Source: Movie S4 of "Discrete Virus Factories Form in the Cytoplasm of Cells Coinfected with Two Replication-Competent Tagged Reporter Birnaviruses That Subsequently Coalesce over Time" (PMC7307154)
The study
The authors tag the VP1 polymerase of IBDV, a birnavirus with a two-segment double-stranded RNA genome, and image the virus factories, the cytoplasmic sites where the virus replicates, in chicken fibroblast DF-1 cells.

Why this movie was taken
It tests the role of the actin cytoskeleton. A live DF-1 cell was transfected with GFP1-10, infected 24 h later with PBG98-VP1-GFP11 (MOI 1), and treated from 2 h postinfection with cytochalasin D, which inhibits actin filament polymerization (1 µM in the methods). Green is GFP reassembled on VP1, used as the virus factory marker. Single panel, confocal. The text states imaging every 4 min from 20 to 22 h postinfection; the file has 38 frames, slightly more than that implies, and no printed clock. Scale bar 10 µm.

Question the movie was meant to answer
How do the green foci behave over time, in position, movement and contact with one another, when actin polymerization is inhibited?

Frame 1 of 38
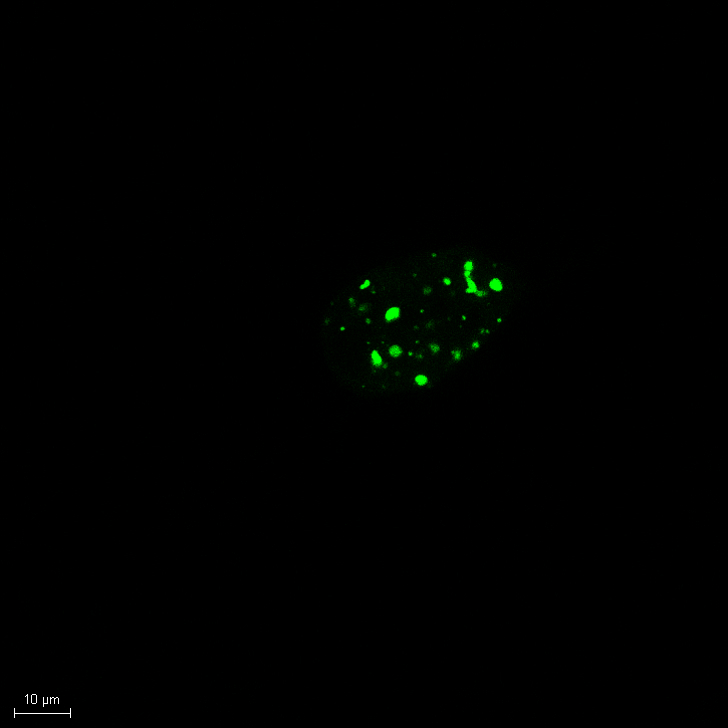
This infected DF-1 fibroblast has gathered IBDV's VP1 polymerase into discrete cytoplasmic factories. VP1 carries the short GFP11 strand, which becomes fluorescent when it joins the GFP1-10 made by the cell, so the signal reports where tagged VP1 accumulates, not RNA synthesis itself. Birnaviruses lack the inner core in which many double-stranded RNA viruses copy their genomes (PMC3907549); in other work, VP3 anchors replication complexes to early endosomal membranes (PMC11884790), and VP1 gathers with VP3 and viral RNA (PMC8941928). Factories could be carried by motors, pushed by cytoplasmic flow, or drift by diffusion, and could grow by recruiting protein or by fusing. Cytochalasin D caps actin filament ends, so the movie asks which of these behaviours survive without normal actin assembly.

About 18 h into treatment, factories have already formed and reached different sizes: a few bright bodies about 2–3 µm across lie among many submicrometre puncta. They spread through most of the cell except a dim zone at its blunt end, which may be part of the nucleus or lie outside the focal plane. Actin inhibition has therefore not prevented their formation or gathered them all at one site. Some are round; one beaded chain several micrometres long is probably several factories touching or partly merged. Faint diffuse signal, probably unassembled VP1, outlines a compact, oval cell body, perhaps retracted by the drug, and a barely detectable thin process about 14 µm long runs from the opposite end. Movement cannot yet be judged.

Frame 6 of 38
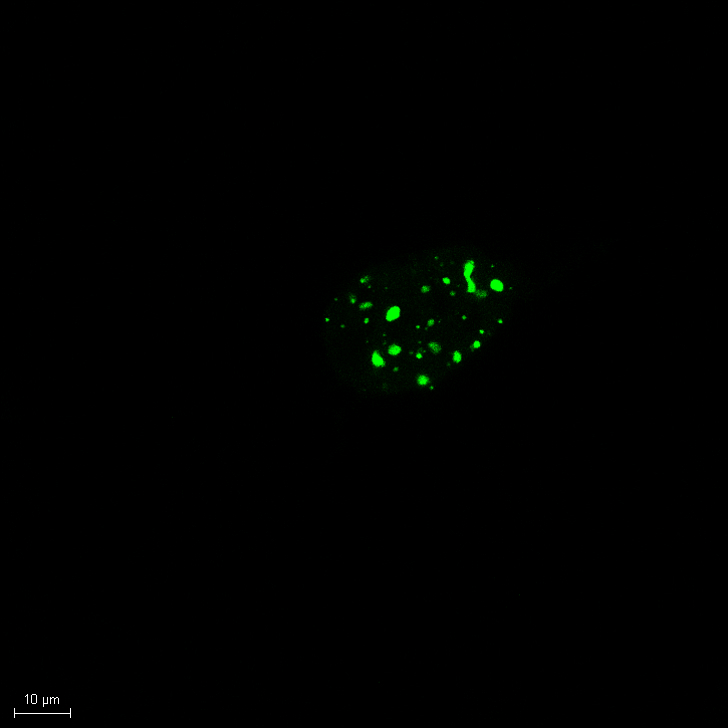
The factories are nearly stationary: over about 20 min, the large bodies shift by only a few tenths of a micrometre and most recognisable puncta keep their neighbours. Free diffusion should carry even micrometre-sized bodies farther than this in that time, so they are probably caged by crowded cytoplasm or tethered to membranes or remaining cytoskeleton. This fits a role for actin in moving them, but without an untreated cell here it cannot prove one.

The clearest shape change is in the beaded chain, whose constrictions fill into a smoother, bent rod. Factories already in contact may be slowly coalescing, although a change in focal height could also hide the necks. The rod has not rounded up, suggesting a viscous or restrained material. No two separate large factories meet. Some factories dim and blur while others sharpen, which is better explained by small vertical shifts than by loss or gain of VP1.

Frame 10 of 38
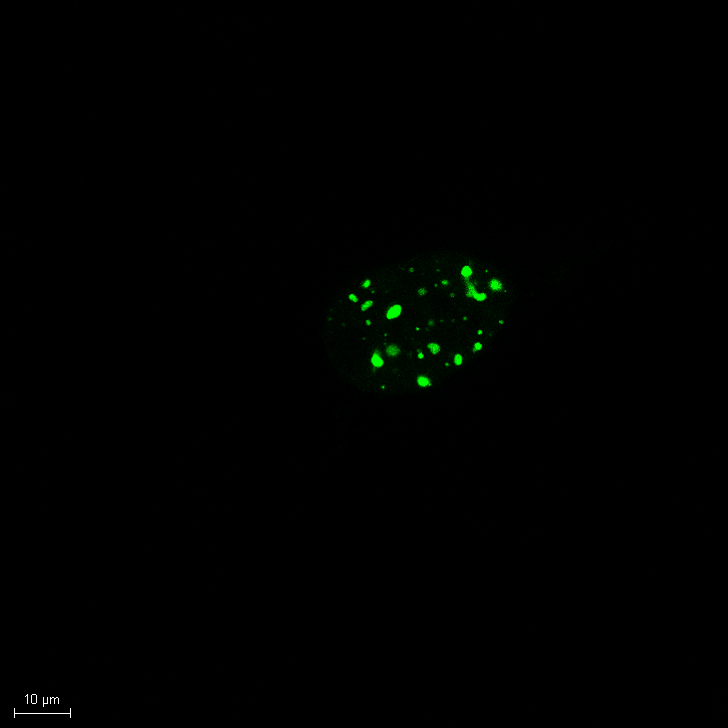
The factories remain held in place, but the cell contents briefly recoil as a unit. For about 12 min the factories only creep apart with a slowly widening cell body; then, in the last 4 min step, they jump together, typically by 0.4–0.5 µm, crowding slightly inward as the long margin nearest the beaded chain draws in by about 1.2 µm. A shared jump like this is not motors hauling factories one by one. It could be a brief contraction by the myosin and actin that remain, or a sudden change in focal height, because many factories blur or sharpen in the same step.

The bent rod changes most. Its lower half dims and a faint neighbouring body brightens over several frames; the jump then leaves a round, bright end joined by a dim middle to a second bright lobe where that neighbour lay. The neighbour may have joined the rod, but both could equally be parts of one structure, or touching factories, that cross the focal plane at different heights. The smoothing I read earlier as possible coalescence is therefore weaker evidence of fusion.

At the cell margin, a punctum that has sat about 2 µm from the centre of a large factory is brought against it in the same jump. No two clearly separate large factories travel together and merge.

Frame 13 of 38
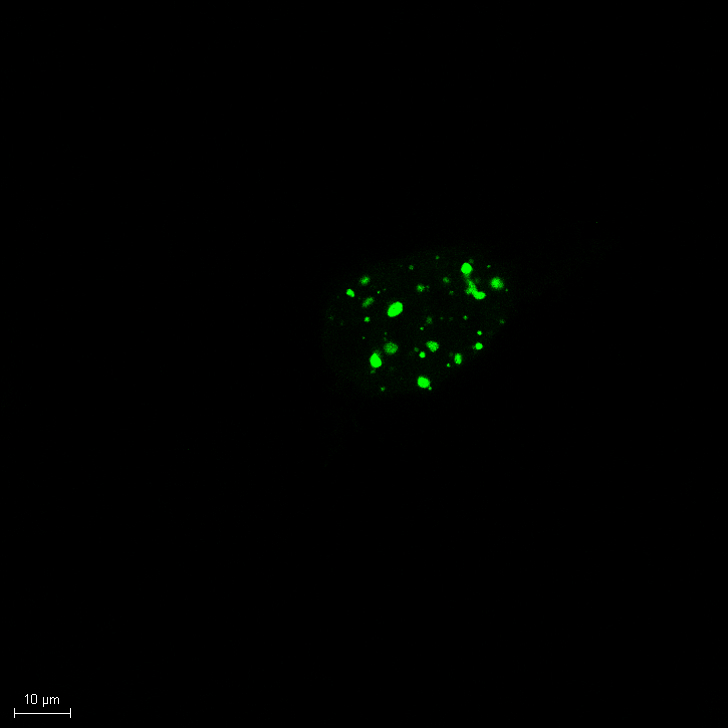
The factories spring back. Within 4–8 min most return to within about 0.1 µm of where the recoil found them, and the cell margin regains its earlier position. The outward shift over these 12 min, about 0.3–0.7 µm for many factories, is therefore mostly recovery rather than new spreading. A reversible, shared displacement suggests factories embedded in an elastic cytoplasm, although a focal jump that was then corrected would look similar. Two factories near the blunt end do separate from each other, by about 0.7 µm, so local deformation or individual movement adds to the shared motion.

The bent rod does not recover its earlier form: it keeps two bright ends, a dim middle and its spacing, so it neither rounds up nor pulls apart. The punctum pressed against the marginal factory is again resolved as a separate spot, but its centre stays nearer, about 1.5 µm away instead of 2 µm. Contact has so far not led to clear merging, and no separate large factories meet.

The thin process becomes easier to see, and a smaller one emerges from a corner of the blunt end. The cell may be extending them, or these flat, attached parts may simply be coming into the focal plane.

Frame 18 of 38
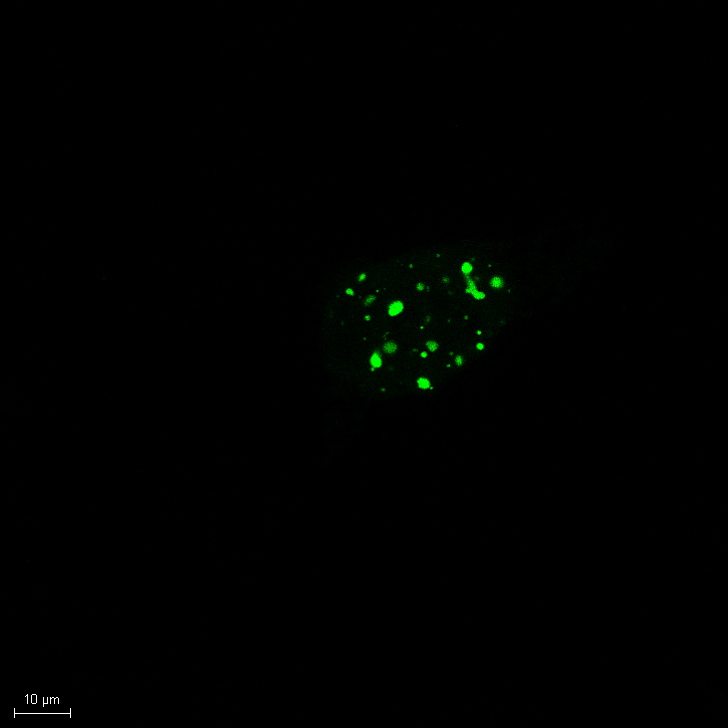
The factories remain caged in a cytoplasm that is still slowly widening. Over about 20 min the largest bodies shift only about 0.2 µm, while factories along the two long margins move apart by a few tenths of a micrometre, spreading the whole field by about 2% across the cell. Two factories near the blunt end part from each other by about 0.4 µm. One of them sharpens, supporting focus rather than VP1 loss as the cause of its earlier dimming.

The thin process now shows as a flat sheet with gaps in it, and the smaller one at the blunt end also strengthens. Both could be remnants of a spread edge left attached as the drug-treated cell body rounded, now in better focus; neither carries a factory.

A small punctum draws about 0.4 µm closer to the large factory nearest the blunt end and now abuts it, with only a shallow notch between them. The punctum beside the marginal factory stays just resolvable. In the linked pair, the dim middle stays at about a quarter of the brightness of the ends, which keep their spacing and do not round together. A real but thin bridge, or two bodies overlapping at different heights, would both look like this. No separate large factories fuse.

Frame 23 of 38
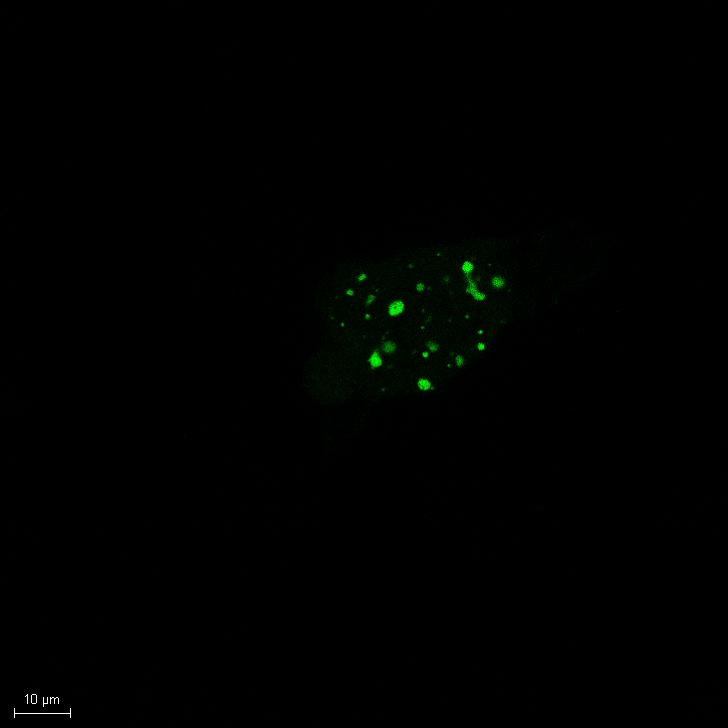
The cell has pushed out a large bleb, and its factories have stayed behind. A rounded bulge about 6 µm across appears at a corner of the blunt end within one 4 min step, then enlarges more slowly to about 8–9 µm. In other cells, blebs inflate when internal pressure detaches membrane from the cortex, and local actin-depolymerizing drug can induce them (PMC3989058). Cytochalasin D could favour the bulge, though infection stress or early cell death could also cause it.

The bulge contains only diffuse signal, probably soluble VP1 carried in with cytosol. In the same step the dim, factory-poor zone beside it brightens by about half, as if VP1-bearing cytosol moved into or over it. The nearest large factory barely moves, so the factories resist local flow, which strengthens the case for caging or tethering.

The factories begin to dim, most by about 10–30%, while diffuse VP1 in the body hardly changes. Uniform bleaching alone would not do this; a focal shift, or VP1 leaving factories, could. As saturation lifts, a dark spot well under 1 µm wide appears inside the central factory, perhaps a VP1-poor region.

The puncta touching two large factories lose the notch that separated them and become blunt corners. These are the best candidates so far for fusion, though touching bodies below the resolution limit would look the same. The linked pair keeps its bridge, and no large factories fuse.

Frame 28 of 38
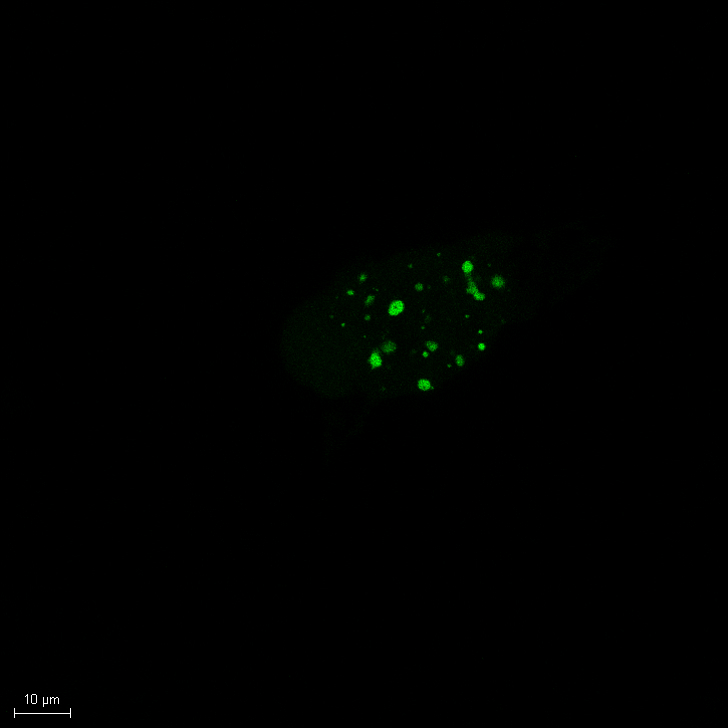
The bleb spreads along the whole blunt end. Within one 4 min step the membrane above the first bulge moves out by about 4–5 µm while the bulge's own lower edge draws back by a little over 1 µm, so two outlines become one smooth lobe. Its front then slows, ending about 4 µm beyond the bulge's previous edge. Membrane is probably peeling away from a weakened cortex, with pressure and membrane redistributing between the old bulge and the new one. In blebbing cells an actin cortex re-forms inside each bleb and pulls it back over 1–2 min (PMC4632591), so a bleb lasting more than 20 min fits cytochalasin D, though late infection or cell death remains possible.

Diffuse VP1 fills the bleb evenly, but no factory enters it, and even small puncta beside its base shift by no more than about 0.2 µm. Cytosol thus seems to pass through a matrix that holds the factories, perhaps membranes, microtubules or intermediate filaments. A second, shallower swelling begins on the cell's shoulder near the linked pair, again without factories, so more than one region of cortex may be giving way.

The linked pair's bridge dims only in proportion to its ends. Factories go on dimming faster than the diffuse VP1. The central factory keeps its dark spot in the same place, which favours a lasting VP1-poor region over noise. Neighbouring large factories remain unmerged.

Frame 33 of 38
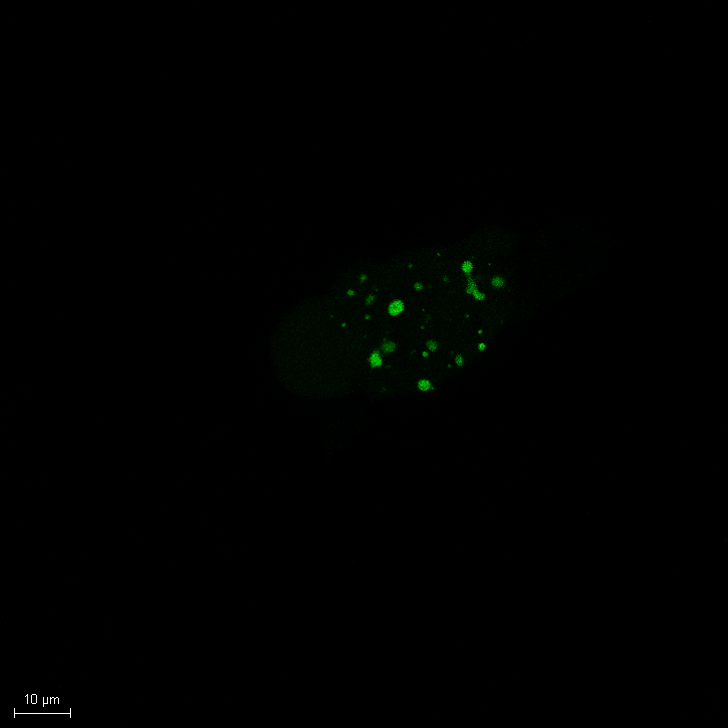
The bleb is still inflating, but slowly. Its front and its lower edge each advance about 2 µm over roughly 20 min, and its outline swells into a rounder lobe. Cytosol probably keeps entering while membrane tension and limited membrane supply restrain it; in zebrafish germ cells, blebs fill by redistribution of cytoplasm without a gain in cell volume (PMC6391022), so water uptake need not be involved. The lack of overall retraction still fits impaired actin assembly beneath the membrane.

The swelling on the shoulder near the linked pair rises by about another 1 µm into a distinct dome, a second bleb, also filled with diffuse VP1 alone. The factories a few micrometres beneath it do not follow.

Bleb and cell body both keep their diffuse VP1, which argues against major membrane rupture but not against early cell death. The factories meanwhile lose a further 10–20% of their signal. VP1 may be leaving them for the cytosol, or they may be slipping from focus; bleaching shared by all VP1 should have dimmed the bleb too, unless it was thickening.

No new foci appear in the blebs, so soluble VP1 alone may not build factories there; it may be too dilute, or lack VP3, viral RNA or membranes. Nearly all existing factories stay within about 0.2 µm of their positions. The linked pair's ends stay apart, and no large neighbours fuse.

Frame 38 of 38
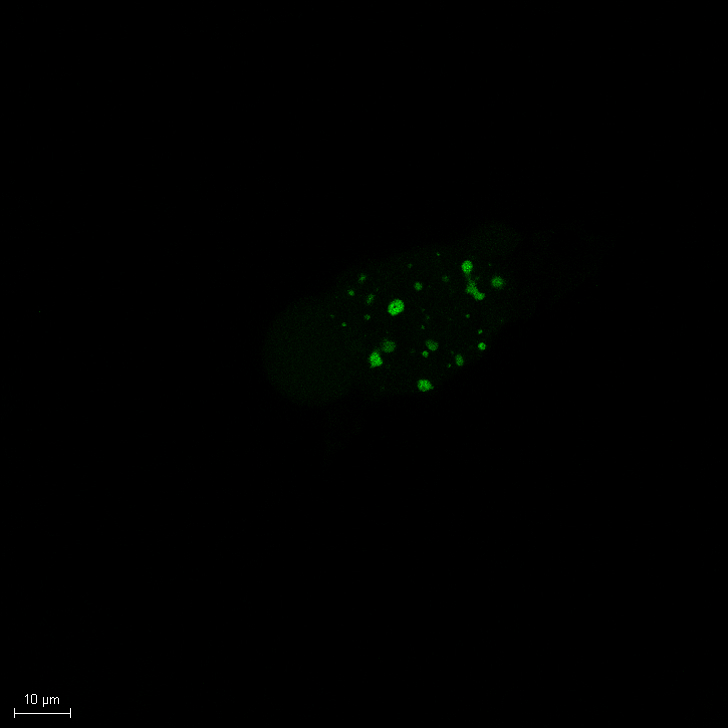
Both blebs are still filling. The large one advances about 1 µm at its front and at its lower edge in 20 min, becoming rounder as a notch sharpens where it meets the flank. The second, on the shoulder near the linked pair, is now a rounded dome about 8 µm wide, rising about 0.5 µm further. This is what pressure does to membrane poorly held by cortex, and the large bleb has now lasted about an hour without collapsing. Both still contain only diffuse VP1.

Nearly all the factories stay within about 0.2 µm of their places. The punctum on the marginal factory remains as a blunt corner with little or no gap, as it has for most of the last hour, and has not been absorbed into a round outline. It may have fused incompletely or may only be touching. The central factory keeps its dark spot, so a VP1-poor region there is likely.

The factories dim further, while diffuse VP1 in the bleb holds steady. Their loss of signal is therefore hard to explain by bleaching alone and may include release of VP1 or a change in focal height.

Overall, with actin assembly inhibited, factories persist but barely travel, and no large separate ones merge. Reduced encounters could explain this, but an untreated cell is needed to attribute it to actin.

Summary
IBDV gathers its VP1 polymerase into cytoplasmic factories. In this DF-1 cell, treated with cytochalasin D since 2 h postinfection, they have already formed by 20 h: a few bodies 2–3 µm across among many small puncta, spread through all but the cell's blunt end. At the stated 4 min interval, the movie lasts about 148 min. During the first hour or so (frames 1–18) the cell body slowly widens and carries the factories apart by about 8% across the cell. One brief inward jump of about 0.4–0.5 µm (frames 9–10) mostly reverses within 8 min; it is either a contraction or a change of focus. Thin processes at both ends gradually come into view. The large bodies I could follow end within about 1.5 µm of where they began.

At about 80 min (frame 21), the cell pushes out a bleb at the blunt end that grows to nearly 20 µm across and lasts to the end. A second, about 8 µm wide, rises on the opposite shoulder (frames 24–38). This fits a membrane poorly supported by actin, though infection or early death could contribute. Diffuse VP1 fills both, but factories stay behind, probably caged or tethered. From frame 20 the factories lose about 30–65% of their signal while diffuse VP1 falls much less, so bleaching alone is a poor explanation; focus or release of VP1 may contribute.

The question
With actin polymerization inhibited, factories stay dispersed, hold their relative positions and move little; much of that movement is shared cell deformation, and after about an hour it nearly stops. No two clearly separate large factories meet and merge. Frames 1, 10, 18 and 38 show this best. The connected pair changes between frames 1 and 10, but focus confounds this; from frame 10 to 38 its ends stay apart. Two small puncta come to touch large factories, one at frame 10 and one by frame 18, and lose the visible gap by about frame 20; these are possible fusions, limited by resolution.

The movie clearly describes behaviour in this cell but only partly answers actin's role: it has no untreated cell, follows one focal plane and may miss contacts between frames. In the three companion movies, whose files do not state the treatment, factories moved two to three times farther over five frames in two cells and no farther in the third.

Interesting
The blebs separate diffuse VP1 from factories. The contrast is clear (frames 28, 38), the reason less so: a matrix or tethers may hold factories, or they may simply lie too far away. Tracking inert beads and labelled endosomes or microtubules during blebbing, with and without nocodazole, would help distinguish these.

The linked pair keeps its bent shape, with ends about 5 µm apart, for nearly two hours (frames 10–38). In DF-1 cells at 16 h, factories of this virus exchange VP1 within minutes (PMC8941928), so a liquid pair should round up unless membranes restrain it, it has stiffened with age or the drug, or the two bodies are not truly joined. I am moderately sure of the shape, less of continuity through the bridge. Three-dimensional imaging, then photobleaching one end and half of a single factory, would test connection and VP1 mobility.

The central factory shows a dark spot at the same place from frame 20, when saturation lifts, to frame 38, about a quarter dimmer than its surroundings. It could be a VP1-poor core containing RNA, VP3 or membrane. I am fairly confident the spot is real, but not of what it is. Super-resolution imaging of VP1, VP3 and double-stranded RNA, plus correlative electron microscopy, would test this.

